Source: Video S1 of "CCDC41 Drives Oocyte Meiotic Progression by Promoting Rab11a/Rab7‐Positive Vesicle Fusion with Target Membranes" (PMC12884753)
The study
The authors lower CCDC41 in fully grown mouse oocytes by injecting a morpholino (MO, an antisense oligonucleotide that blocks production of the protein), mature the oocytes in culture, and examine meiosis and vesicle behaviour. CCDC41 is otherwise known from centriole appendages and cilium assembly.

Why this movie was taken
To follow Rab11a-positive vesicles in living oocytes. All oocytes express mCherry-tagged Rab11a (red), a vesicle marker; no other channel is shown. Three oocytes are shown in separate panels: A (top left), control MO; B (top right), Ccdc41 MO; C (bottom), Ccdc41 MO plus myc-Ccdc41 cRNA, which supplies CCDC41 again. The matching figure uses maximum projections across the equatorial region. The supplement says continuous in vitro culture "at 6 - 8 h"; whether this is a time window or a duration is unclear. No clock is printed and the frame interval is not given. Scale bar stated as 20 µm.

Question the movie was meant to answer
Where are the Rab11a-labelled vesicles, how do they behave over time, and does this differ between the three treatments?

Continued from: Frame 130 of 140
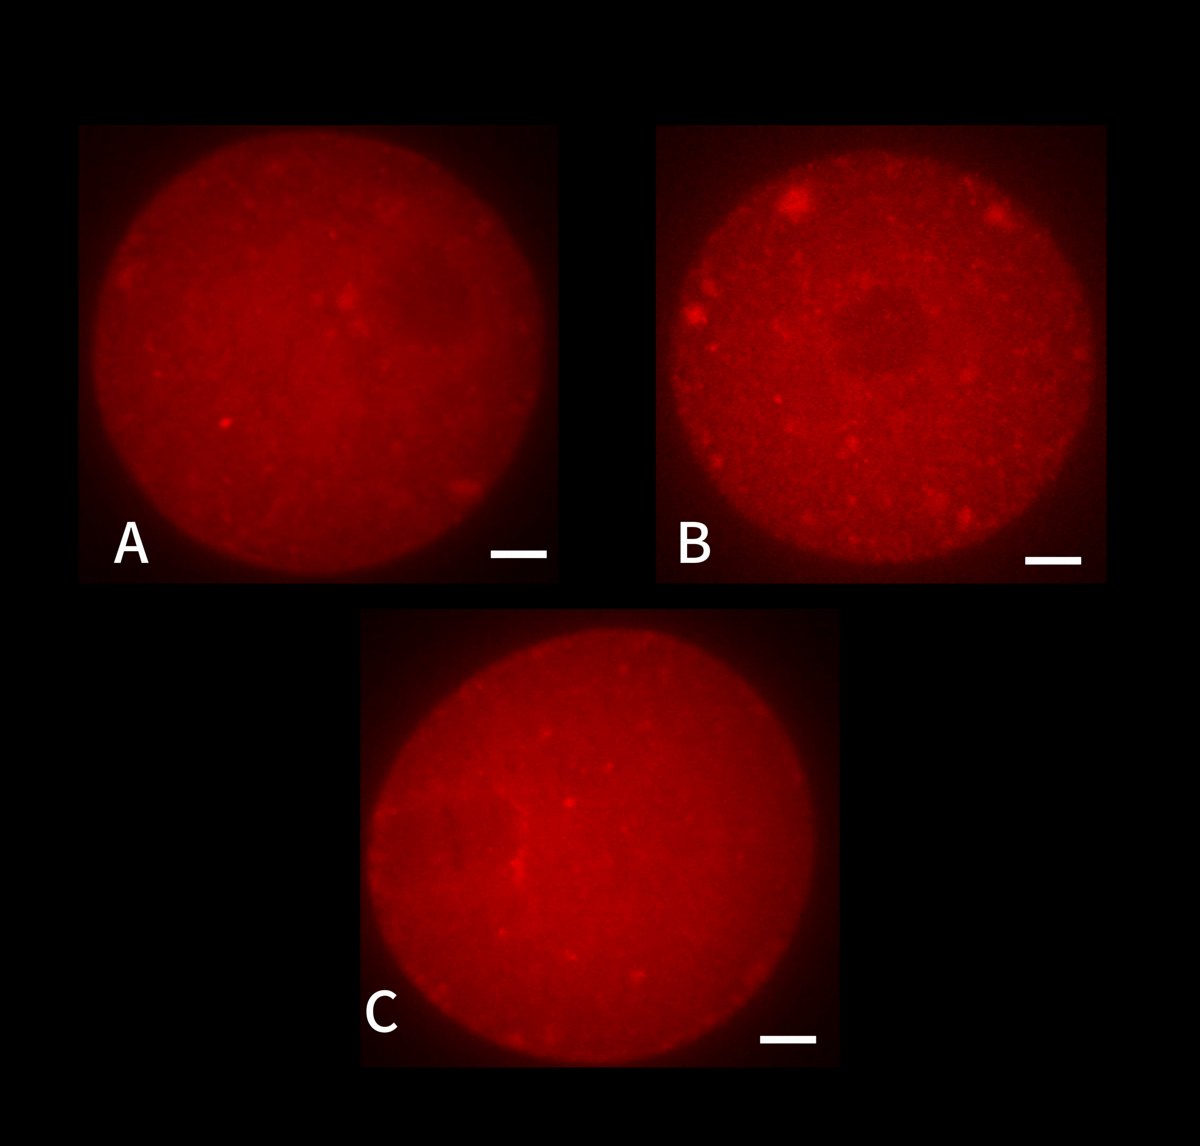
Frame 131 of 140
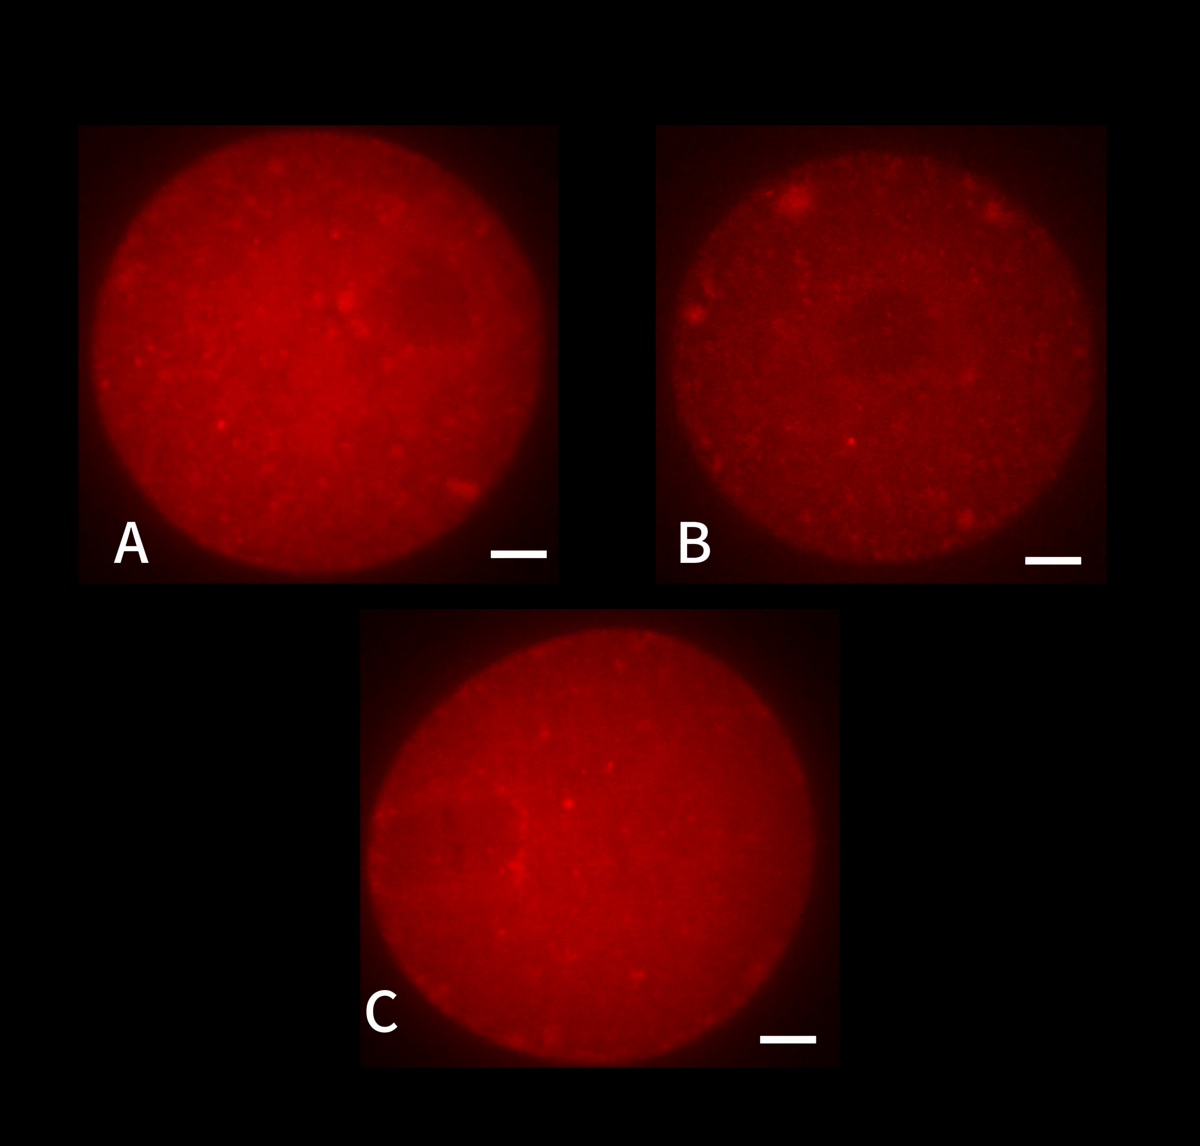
The knockdown oocyte shows a Rab11a accumulation that stays in place while its appearance changes. The soft interior patch gives way to one sharp, intense punctum at almost the same position, so the bright spot need not have travelled there. A vesicle moving in depth at a tethered site, or compaction of a small cluster, would fit. Another interior punctum is lost, while the large cortical bodies persist. The whole panel dims as the intense spot appears, again favouring display rescaling over Rab11a loss; this also blurs the outline of the central region.

The control changes again after its apparently repeated image. Its brightest punctum weakens and shifts slightly, several small vesicles appear, and the cluster beside its Rab11a-poor region is retained but slightly rearranged.

The rescue keeps its main puncta with only small shifts. Vesicles now trace a looser arc along the region's inward edge, suggesting spread around the presumed spindle pole; the dark bar is fainter. No Rab11a-poor region migrates.

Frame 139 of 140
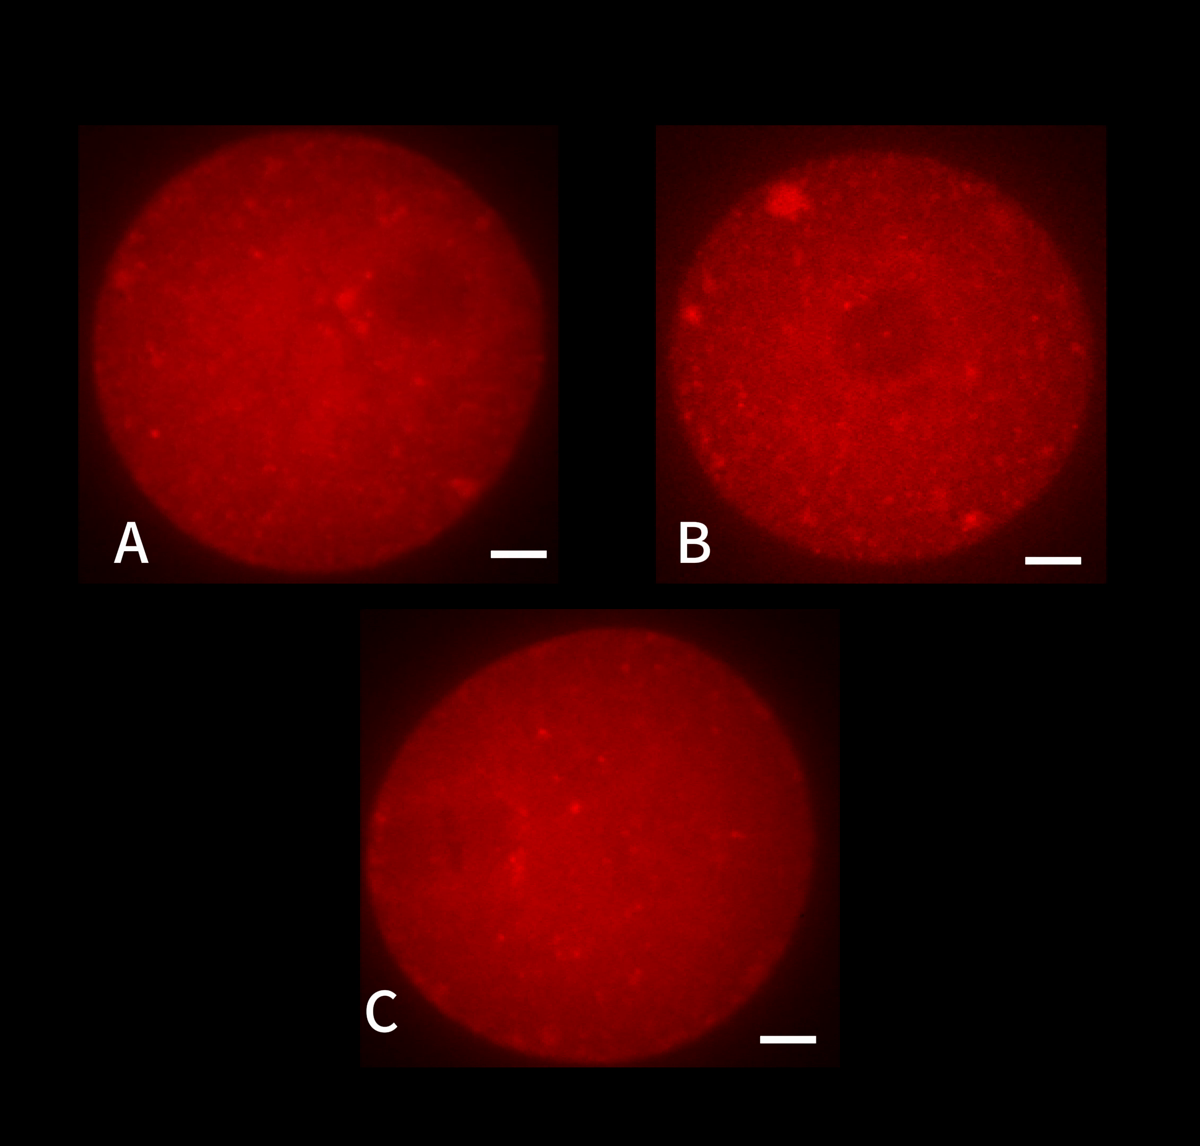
The knockdown oocyte now shows that single Rab11a vesicles can creep or pause for several frames without normal CCDC41. One interior punctum creeps a short way before it is lost. Another shifts by successive small steps, and a third holds its position for about four frames before vanishing. Slow stirring or brief tethering would fit; none makes a visible run to the cortex. A faint punctum also persists near the middle of the central Rab11a-poor region, either within a spindle seen end-on or above or below it in the projection. One large cortical body nearly disappears even as the whole panel rebrightens, so local dispersal or defocus, not display scaling, explains its loss.

The control keeps its cluster beside the Rab11a-poor region. The rescue's brightest punctum creeps slowly inward, its inner-pole vesicles regroup and the dark bar is clearer. No region has migrated, so spindle transport by these vesicles remains untested here.

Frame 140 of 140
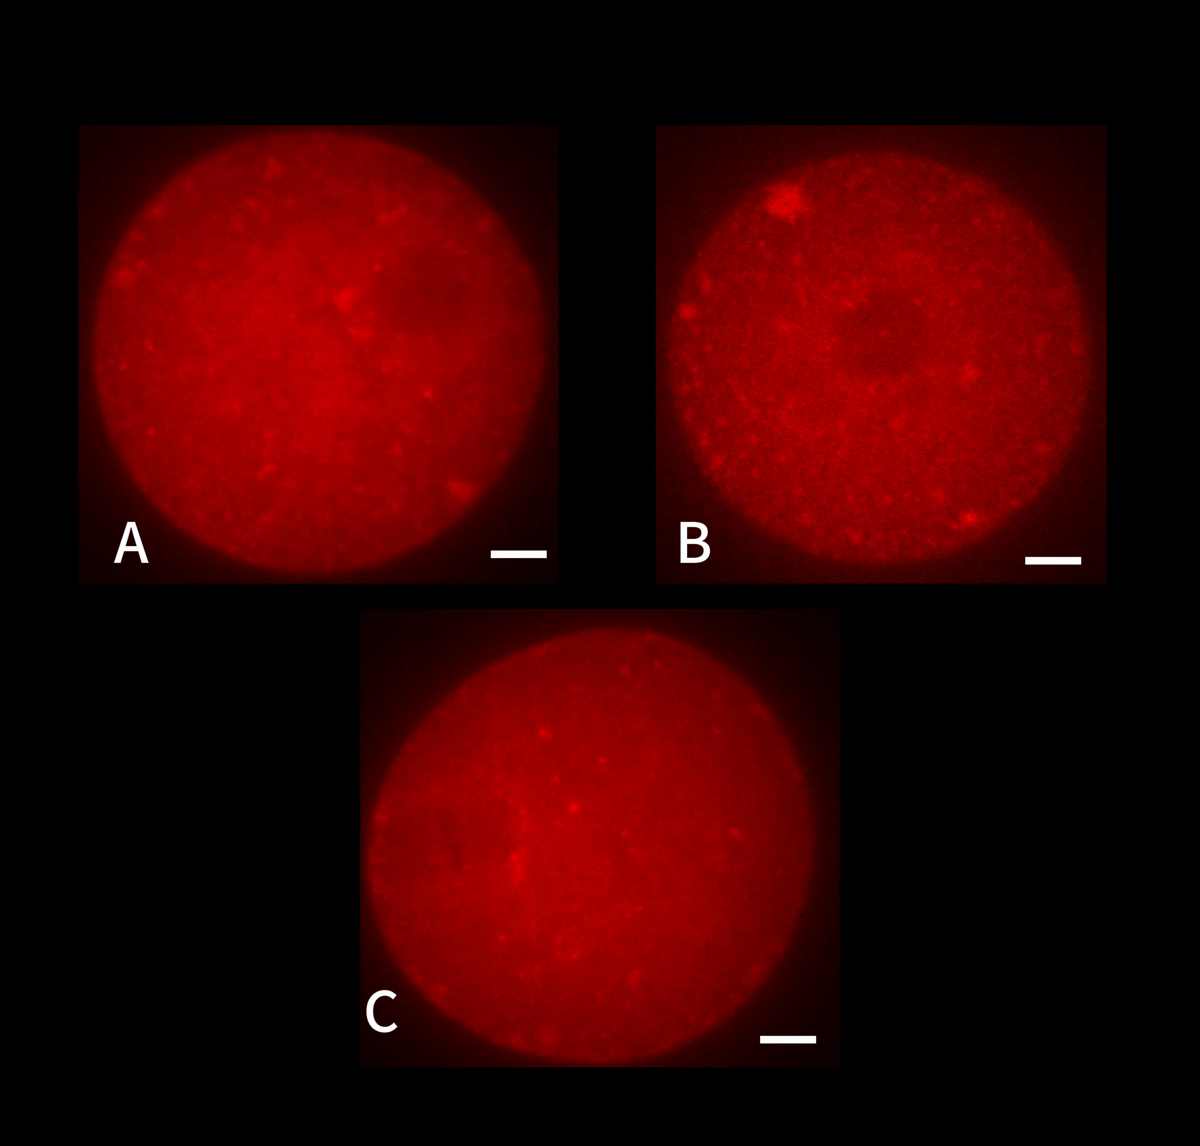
Rab11a vesicles end the movie as they have behaved throughout: small ones turn over around longer-lasting accumulations. In the control, one interior punctum barely moves and another appears nearer the opposite cortex, while the cluster beside the Rab11a-poor region stays and its neighbouring group spreads, consistent with retention at a lasting site. The rescue holds its main puncta almost still; vesicles at its presumed inner spindle pole form a narrow streak, and the dark bar is fainter. The knockdown loses its sharp punctum at the central region's border but keeps its cortical bodies and the faint spot within the rounded region.

Vesicle movement therefore continues with CCDC41 lowered. The more consistent contrast is a lasting cluster beside a cortical region in control and rescue, versus none beside a central region in the knockdown. CCDC41 may help gather vesicles near the spindle, but one oocyte per treatment, possibly at different meiotic stages, cannot establish that, and no region migrated.

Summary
Rab11a marks recycling endosomes. In earlier mouse oocyte work, these vesicles carried actin nucleators and were moved outward by myosin Vb (PMC5021521), along an actin network needed to position the spindle (PMC5187413). No clock is printed, so times here are frame numbers. From frame 1 to 140, small vesicles turned over in all three oocytes around larger, longer-lasting accumulations. In the rescue, vesicles lined the inward edge of a cortical Rab11a-poor region throughout; a dark line across it, ragged at first and nearly straight by about frame 44, suggests chromosomes aligning in a spindle. In the control, a similar cluster settled beside its region from about frame 71 and stayed to the end, while the region changed from a long area parallel to the cortex to a round one. The knockdown's region was central, first a pinched band about two fifths of the cell's diameter long, shortening to about a quarter by frame 45 and nearly circular, about a fifth across, from about frame 80. Its border vesicles paused but formed no comparable lasting cluster, while many puncta and several bodies lined its cortex. No region migrated to the cortex and no polar body formed, so spindle transport was not observed.

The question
The movie answers this partly. In all three oocytes, Rab11a vesicles are scattered through the cytoplasm, with larger bodies near the cortex; the knockdown shows several times more puncta above its haze, most densely near the cortex. Lowered CCDC41 did not stop movement: from one recorded image to the next, only about a third of interior puncta hold their place in the knockdown, much as in the control, against about four fifths in the rescue. Slow-moving puncta show no net outward drift in any oocyte, though faster runs would be missed between frames. Lasting clusters lie beside a cortical region in the rescue (frames 1–140) and control (frames 71–140), whereas the knockdown has none beside its central region. Here the rescue resembles control, which supports a CCDC41 effect, but its vesicle turnover does not. There is one oocyte per treatment, stage is unknown, the control's image is repeated about every sixth frame, and frame intervals may differ, so speeds cannot be compared.

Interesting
Vesicles gather at the cytoplasm-facing side of the presumed spindle in the rescue and control. They might be captured at a spindle pole and help push it outward; other work found actin growing from vesicles, likely from the endoplasmic reticulum, around the migrating spindle (PMC6959240). I am fairly confident of the clustering, less so of the pole. Tubulin and DNA labels, plus brief nocodazole or cytochalasin treatment, would test it.

The knockdown's region starts as a long band and rounds gradually, which argues against an intact nucleus and for an unmigrated spindle tilting toward the viewer or shortening. The control's region also rounds, so this is not specific to the knockdown. DNA and tubulin labels with z-stacks, in many oocytes, would decide.

Large cortical bodies loosened or faded: the control's largest faded from about frame 94 onward, and the rescue's by frame 46, while the knockdown's largest became irregular. They may be vesicle stores that exchange members. I am moderately confident of the change, less of exchange, since focus contributes. Photobleaching single bodies and correlative electron microscopy would test this.

